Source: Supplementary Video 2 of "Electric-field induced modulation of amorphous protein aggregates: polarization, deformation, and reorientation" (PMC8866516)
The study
The authors use amorphous, micron-sized protein aggregates as a cell-free model system. Hen egg-white lysozyme is treated with the reducing agent DTT (20 mM, pH 7.0), which breaks its disulfide bonds so that it unfolds and aggregates. The preformed aggregates, at least two days old, are put in a cell between two transparent ITO-coated glass electrodes 1 mm apart, and watched under a weak alternating field.

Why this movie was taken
It is one of three, each with a different total protein concentration; the text links this one to the intermediate sample, 1 mg/ml, in a sinusoidal field of 100 Hz and 5 V/mm. It is time-resolved polarized optical microscopy on an inverted microscope, focused just above the bottom electrode. The electrodes lie below and above the sample, so the field runs along the viewing direction. There is no fluorescent label; colours are optical, not markers. Single panel, 88 frames; no clock or scale bar is printed, and the frame interval and scale are not given.

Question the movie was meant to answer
What, if anything, happens to the shape, position and orientation of individual aggregates and clusters while the field is applied?

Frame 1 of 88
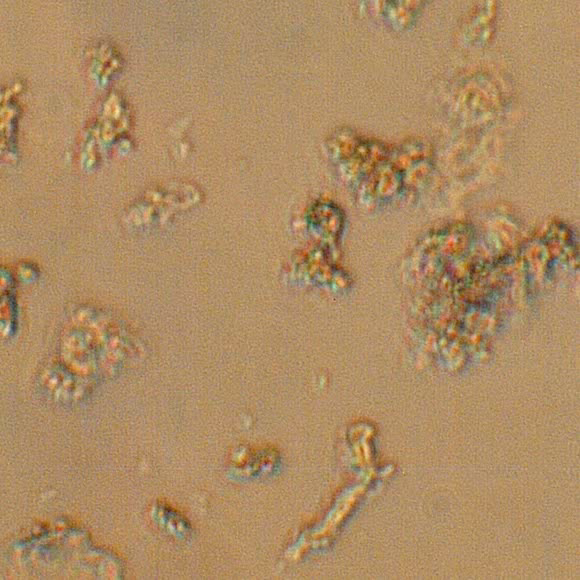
The system is lysozyme that has lost its fold. Native lysozyme is a compact enzyme held together by four disulfide bonds. DTT reduces them, the chains open and expose hydrophobic residues, and the chains stick together in disordered, amorphous aggregates. No cell or chaperone acts here, so any change must come from adhesion between particles, their surface charge, the surrounding ions, gravity, Brownian motion and the applied field. Lysozyme is strongly basic, so the aggregates probably carry net positive charge at pH 7, with a counterion cloud that a field can polarize. A 100 Hz field should cancel most net electrophoretic drift, leaving induced dipoles, torques and electrode-driven flows as candidates to turn, move or reshape the clusters. Because the field points along the view, an elongated cluster aligning with it would stand up and look shorter.

At this point the protein is already clustered. Bead-like grains have joined into irregular clumps, one large, loose cluster with a side arm, and a slender, branched aggregate lying largely in the focal plane, with clear solution between many of them. Blurred aggregates beside the sharp ones lie at other heights, so the population is not a single layer. One frame cannot show whether the field is already acting; these shapes and orientations are the baseline.

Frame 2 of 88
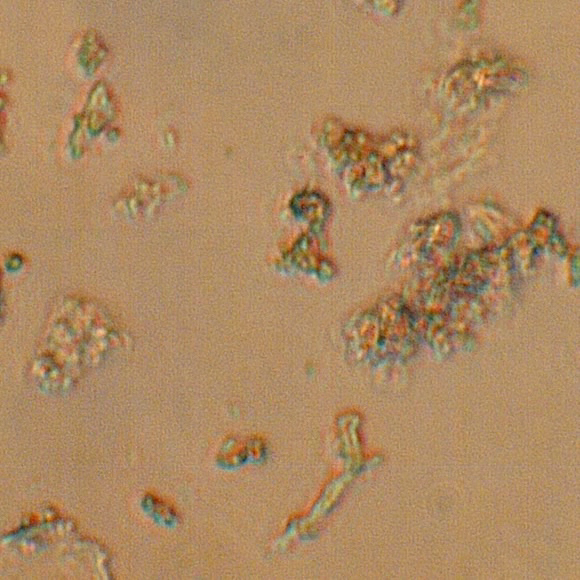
The largest lysozyme cluster has probably grown by capturing a whole, already formed aggregate. A grainy lobe now juts from its lower flank into what was clear solution, while its older grains, upper lobe and side arm keep their arrangement, so no part has swung away to supply it. The notch is the bay left between the old outline and the new lobe. Capture of this kind needs no growth chemistry: exposed hydrophobic patches only have to touch. The newcomer was not in focus anywhere before, so it probably sank from above or was carried in. Unfolding of a hidden part is possible but less likely, and one interval cannot say whether gravity, flow or the field brought it.

The pale aggregate near the upper right has also gained a broader, sharper clump, which could be a second arrival or a tilt. Nearly all the other aggregates shifted together and their grain contrast changed, which points to stage movement and refocusing rather than individual electrophoresis. The slender branched aggregate kept its length and angle, so it shows no sign of standing up along the field.

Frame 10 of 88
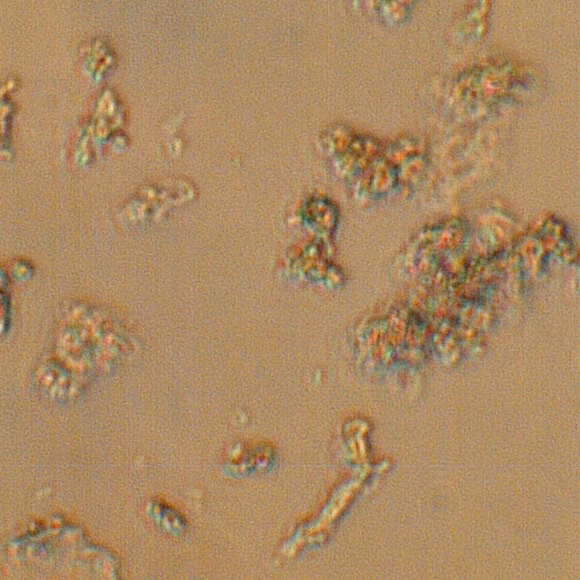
Another lysozyme body, a dense, smooth-edged wedge, has come down below the side arm of the large cluster. It appears there pale and blurred in frame 6, shifts a little and sharpens over the next two frames while its neighbours keep their focus, then holds its place in frame 9. That sequence fits a body sinking to the electrode and stopping on contact; its route from outside the view could be flow or plain settling. A much smaller grain, meanwhile, wanders unevenly through the solution between the large cluster and the branched aggregate, so it is still free.

The last frame does not continue this. It lacks the wedge, has the grain contrast of the opening frame, and its shared drift falls between frames 1 and 2, so it is almost certainly an earlier moment placed out of order; the wedge has not left. It is still useful, because it already shows the lobe on the large cluster at the opening focus, so refocusing did not create that lobe. The settled clusters neither turn nor reshape, and the branched aggregate shows no alignment with the field.

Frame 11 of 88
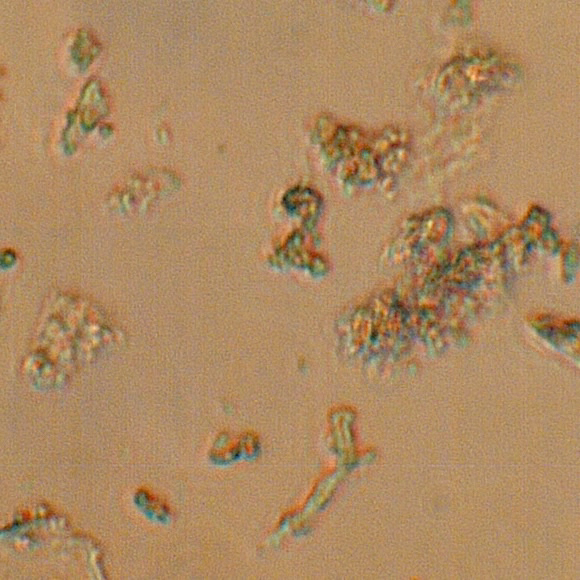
The dense lysozyme wedge is in view again below the side arm, exactly where it had settled before the out-of-order frame, so it has not travelled; it is resting on or stuck to the electrode. The tiny grain seen wandering earlier is probably the small body that now lies just off the lower flank of the large cluster. It has changed from bright to dark, which a small change in height or pose would produce, and a narrow gap still separates it from the cluster, so it has not joined.

The settled aggregates show a large common displacement and a change in grain contrast against the preceding frame. Both come from the misplaced frame, since spacings, angles and contrast agree with those just before it. The large cluster therefore keeps its captured lobe, with no contact opened or closed, and the branched aggregate shows no sign of standing up along the field. Movement belongs to the bodies still free in solution, as expected if adhesion to the surface outweighs any field torque.

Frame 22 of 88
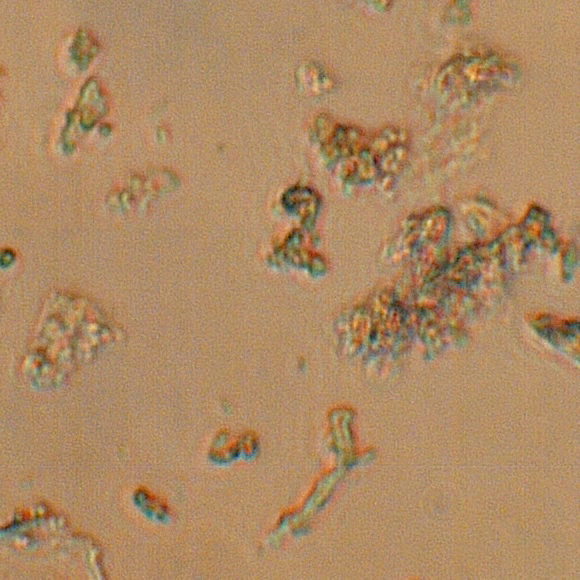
A tiny free lysozyme grain now docks on the lower flank of the large cluster. It lay just off the edge before; in frames 12 and 13 it is against the protruding grains, and it then keeps that place without drifting through frame 22. A ring drawn on frame 12 marks this very spot. Firm holding after a wandering approach suggests a short-range contact, probably hydrophobic, that thermal motion cannot break.

A second, larger loose aggregate comes down above the compact cluster in the upper middle. It enters as a pale, haloed body, drifts slowly and unevenly toward the cluster, and sharpens into a few grains while its neighbours keep the same focus, so it is probably sinking as weak flow carries it sideways. Gravity and convection could do this without the field; electrode-driven flow remains possible. It has not touched the cluster, and the blur hides whether it is also turning.

The large cluster otherwise keeps its lobes and side arm, the wedge stays where it settled, and the branched aggregate keeps its length and angle, so adhesion probably outweighs any field-induced torque.

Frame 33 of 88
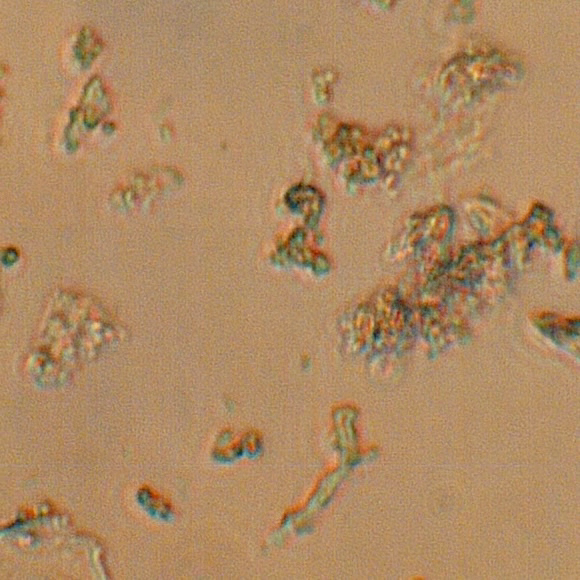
The small unattached lysozyme aggregate is now tumbling as it approaches the compact cluster, which answers whether blur was hiding rotation. It goes from a pale, broad patch to a darker knot of grains, then a short oblique body with a side grain, and finally a narrow body with its long axis pointing toward the cluster. Turning and tilting of one asymmetric clump explains this sequence better than repeated breaking and rejoining, although changing focal height adds to the outline changes.

It moves only a little closer and a gap remains, so rotation outpaces travel and no joining is seen. Brownian rotation or shear near the electrode could turn so small a body; field torque is possible, but it ends visibly elongated across the view rather than standing up along the field.

The larger aggregates, including the branched one, keep their shapes and angles. Being free of the surface and small therefore probably matters more for movement here than exposure to the field alone.

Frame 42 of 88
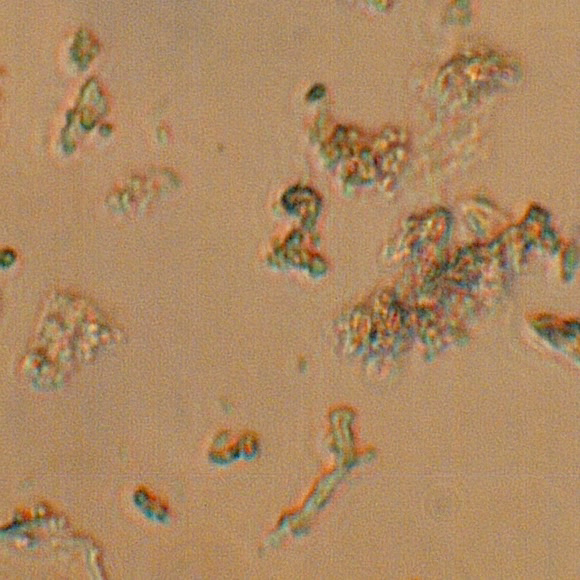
The small unattached lysozyme aggregate reaches the upper tip of the compact cluster and appears to dock there. It keeps turning on the way in: its pale, elongated form shrinks to a dark, round body, opens again into a clump beside the tip, and ends as a compact, dark oval. By the last two frames a pale grain bridges the oval to the cluster, and the space between them has closed. The bridge is probably the body's own second grain, so the clump seems to have caught hold by one end, as a patchily sticky surface would allow.

Its short, dark outline suggests that its long axis now points partly along the view, where light crosses more protein. That is the direction of the field, so this is the first pose here that fits induced-dipole alignment. Tumbling passes through the same pose, however, and once a contact has formed it could hold the body there without a field. Attached aggregates, including the branched one, keep their shapes and angles, and the grain captured earlier on the large cluster is still in place.

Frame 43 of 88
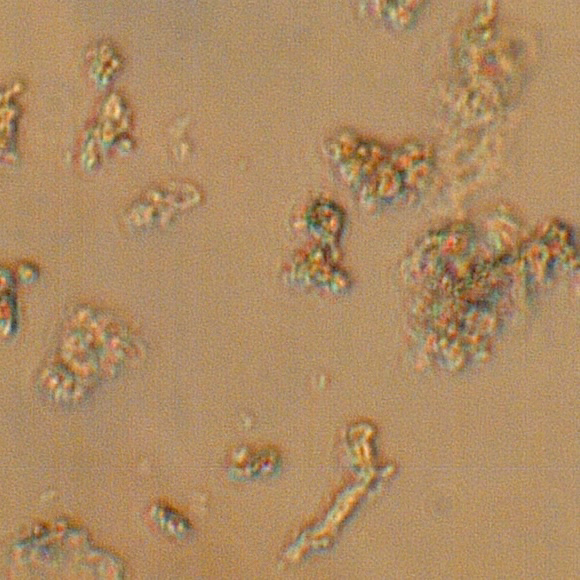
This frame shows the lysozyme population at an earlier moment, before the large cluster gained its lower lobe. The wedge and the small docked body are absent, the grain contrast is that of the opening frame, and the settled aggregates have jumped back to within a fraction of a grain of their opening positions. So many independent losses in one interval are not plausible; the frame is out of order, and no cluster folded, released its parts or answered a field switch.

Read in its proper place, just after frame 1, it shows a new body arriving. The pale aggregate near the upper right of the field is still there as it was at the start, but above it now hangs a large, blurred clump that the opening frame lacks. Since its neighbours keep their focus, this body is at another height and probably on its way down from suspension. The early broadening of that aggregate therefore looks less like a tilt and more like a capture. The branched aggregate keeps its length and angle.

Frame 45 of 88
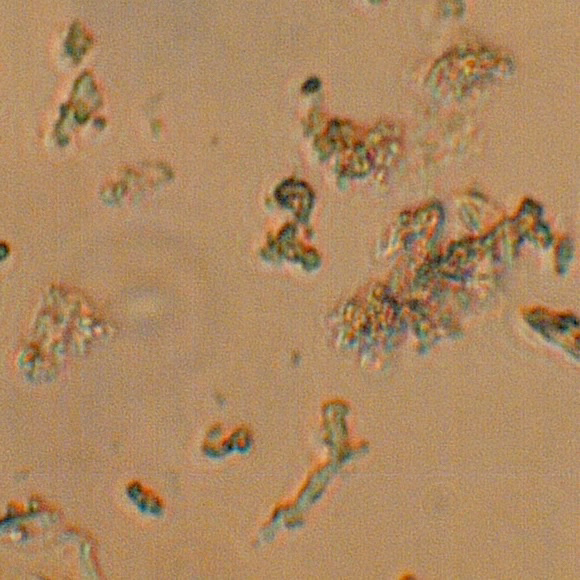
A suspended lysozyme clump lands on the pale aggregate near the upper right. Frame 44 continues the misplaced early sequence: the blurred body seen above this aggregate in frame 43 is gone from there, and a sharper, grainy clump now lies across the aggregate's top, while neighbours hold still and keep their focus. A newcomer sinking and docking explains this better than the old aggregate tilting. The large cluster has no lower lobe yet, so its growth is a separate, later capture. A field along the view could help one body settle on another, because induced dipoles attract when stacked along the field, but gravity and stickiness suffice.

Frame 45 then resumes the later sequence, with the lobe, the wedge and the small docked body all in their later places. The shared displacement is larger and the focus sharper than when that sequence was last seen, so some time or a refocus separates the two. The small body is still joined to the tip of the compact cluster by its pale grain, in the same compact, dark pose. The branched aggregate keeps its length and angle, showing no alignment with the field.

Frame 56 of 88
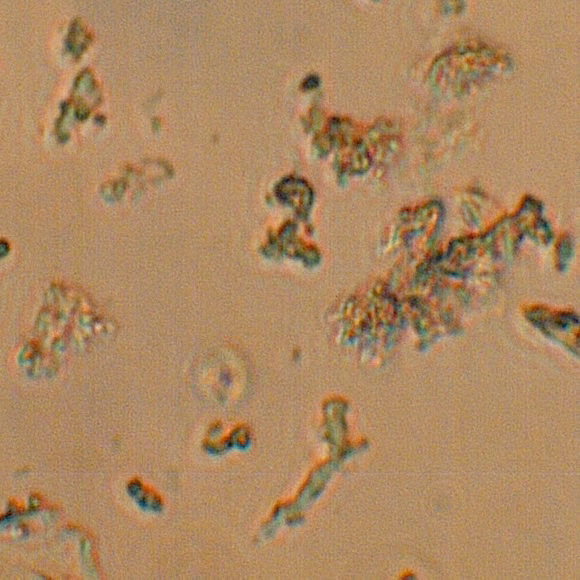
Flow is carrying small suspended lysozyme bodies past the settled aggregates, all in much the same direction, and one of them is probably sinking as it travels. It appears above and beside the hook-shaped aggregate, crosses open solution and arrives just above the paired grains, while its wide, faint halo tightens around a darker centre; since halo width reflects distance from focus, its height is probably falling toward the electrode. Its steps shrink from about a tenth of the field per frame to about a fiftieth. A fainter body passes below the large cluster at about a tenth of the field per frame and leaves the view, and a very wide, faint halo, probably one body higher still, crosses over a third of the field in a single frame at the start. Faster travel at greater height is what a shear flow over a solid surface gives, and it argues against individual field responses. Convection or electrode-driven flow could supply the current.

The settled clusters and branched aggregate keep their shapes and angles. The small dense body on the compact cluster no longer tumbles or shifts relative to it, as a docked body should. Its compact pose persists too, but the contact explains that at least as well as field alignment.

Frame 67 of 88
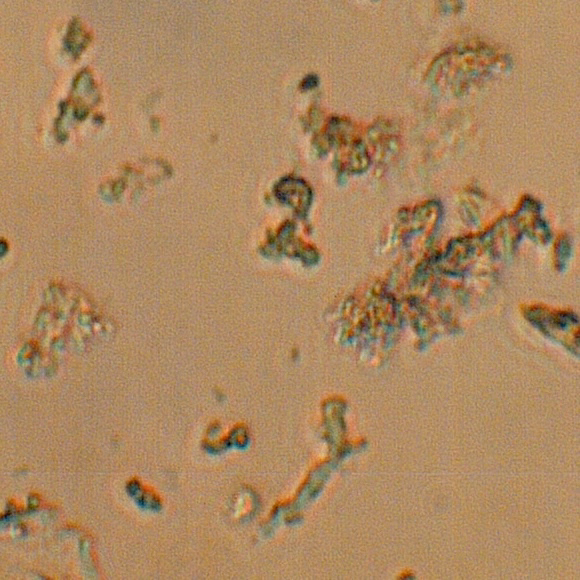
The suspended lysozyme body passes over the paired grains without sticking and slows beside the lower end of the branched aggregate, as expected of a particle sinking into slower flow near the electrode. Its steps fall about sixfold between the crossing and the end. It overlaps the pair in projection, yet both grains keep their positions and shapes, so it probably crossed at a greater height. Its halo then tightens and its centre turns from dark to bright, which supports a continuing change in height, though tumbling could contribute. Its path bends toward the branched aggregate, but a gap remains, so attraction or joining is not shown. The faint grain above the pair was there before the body came, so nothing was shed.

The fainter body that travelled below the large cluster has gone with the current. No other body crosses now, so the slowing of this one cannot be compared with flow at other heights. The small dense body stays docked on the compact cluster in the same pose, and the settled aggregates neither turn nor reshape, consistent with adhesion holding them against any field torque.

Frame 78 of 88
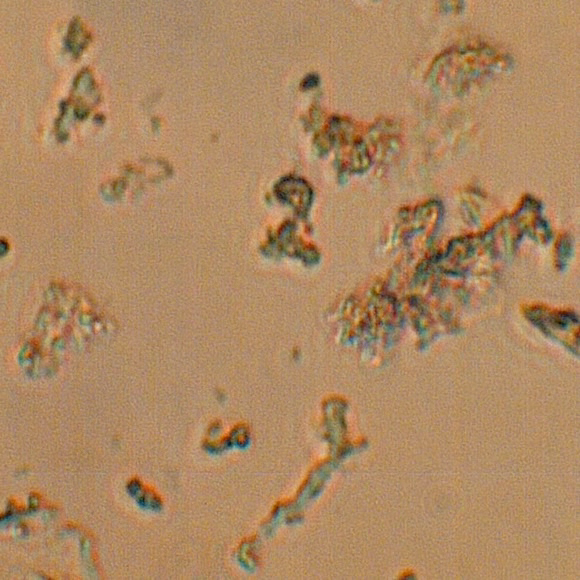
The suspended lysozyme body has now come down to the level of the branched aggregate and meets its lower tip. Its halo disappears and separate grains emerge while the aggregate's focus stays the same, which strengthens the sinking interpretation. It first closes the gap until the two outlines touch, then keeps moving and turning around the tip, ending just beyond it as a narrow body roughly in line with the aggregate. That continued motion argues against firm sticking at first contact. A faint link remains, so it may be loosely tethered, rolling on a weak hydrophobic contact, or simply passing.

The branched aggregate is not pulled or turned. Dipoles induced along the view should repel when side by side at the same height, so simple dipolar attraction is an unlikely cause; residual flow, including electrode-driven flow, is likelier. The other aggregates, including the small dense body above the compact cluster, hold their shape and pose, as expected if adhesion dominates.

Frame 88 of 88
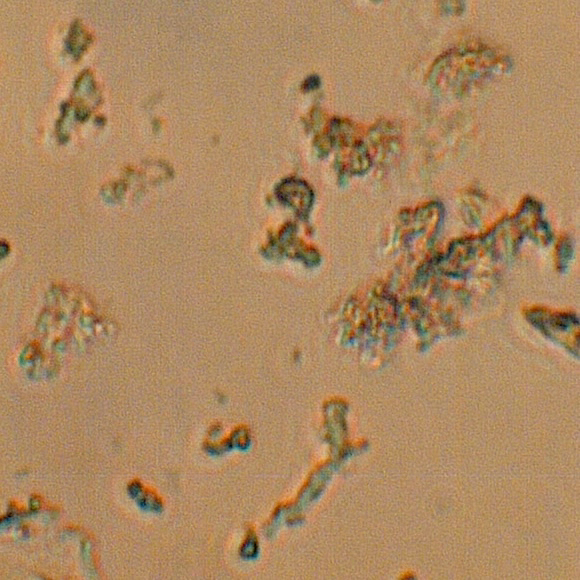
The small lysozyme body has stopped travelling but not moving. It hovers beside the lower tip of the branched aggregate, shifting toward and away from it by no more than about half its own length and turning, with no net progress. Any current that carried it here is therefore weak at this level, and jostling by thermal motion, perhaps on a loose tether, is the likeliest cause. A narrow gap separates the two at the end, so my faint link was not firm joining.

The body also changes from pale, separate grains to a dark, compact oval, then a teardrop with a bright centre, while the branched aggregate keeps its focus. It probably tips some of its length toward the viewing direction, as field alignment would require, but tumbling or a height change fits equally well, and the pose is not held. The body docked on the compact cluster is the contrast: it does not move or turn relative to its host, so firm contact and loose hovering look clearly different here.

All the settled aggregates keep their shapes and angles. Across the movie, clusters change mainly by gaining bodies from suspension, not by bending or turning, and without a field-off comparison this growth cannot be assigned to the field.

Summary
DTT-reduced lysozyme loses its fold and exposes hydrophobic residues, so the chains stick together in irregular, grainy aggregates. Here the settled aggregates stay rigid and grow by catching bodies from suspension. Frames 43, 44 and 10 are out of order: shared drift, focus and content place them, in that sequence, between frames 1 and 2. So ordered, a blurred clump appears above the pale upper-right aggregate (43) and lands on it (44), then a grainy lobe is added to the largest cluster (10). A dense wedge settles over frames 6 to 8. A tiny grain wanders from frame 3, lies beside the largest cluster in 11 and is docked by 12 to 13. A small aggregate sinks from frame 14, tumbles, docks on the compact cluster by 42, and stays fixed there to 88. Other bodies ride a shared current (45 to 56), faster when farther from focus. One slows, touches the branched aggregate's tip (about 74) and hovers beside it to 88.

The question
The movie answers partly. Shape: clusters change by addition. The largest gains a lobe and a grain, the upper-right one a clump, and the compact cluster a small body; none visibly bends, breaks or folds. Position: settled aggregates share only a common drift, while free bodies travel, slow near the electrode and may dock. Orientation: free bodies turn, attached ones do not, and the branched aggregate keeps its angle throughout. The body on the compact cluster holds a compact pose that would fit alignment along the field, but its contact could hold it equally well. The other two movies of the paper also show bodies drifting in, and the more crowded one fills up by similar landings. None has a marked field-off period, so gravity, flow and stickiness remain sufficient explanations and field causation is untested.

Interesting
First, contact does not guarantee capture. One small body docks and does not move relative to its host (frames 42, 45–88), whereas another touches a tip and keeps jostling beside it (about 74–88). Aged surfaces may differ in exposed hydrophobic patches or charge. Confidence is high for the behaviour, low for the cause; bringing particles together repeatedly at varied salt, with ANS dye to report hydrophobic surface, would help.

Second, capture happens although similar dipoles lying side by side across the field should repel (PMC6190311). Bodies arriving from above could instead be attracted, because stacked dipoles attract, or electrode flow could sweep them together. Confidence is low; counting dockings with the field off and on, at several frequencies, with the focus stepped through height, would separate these.

Third, the wedge is smooth-edged and dense among grainy neighbours. It could be more tightly packed protein, but also a crystal or foreign particle. Confidence is low; Raman microscopy would check composition, and rotating the sample between crossed polarizers would check order.

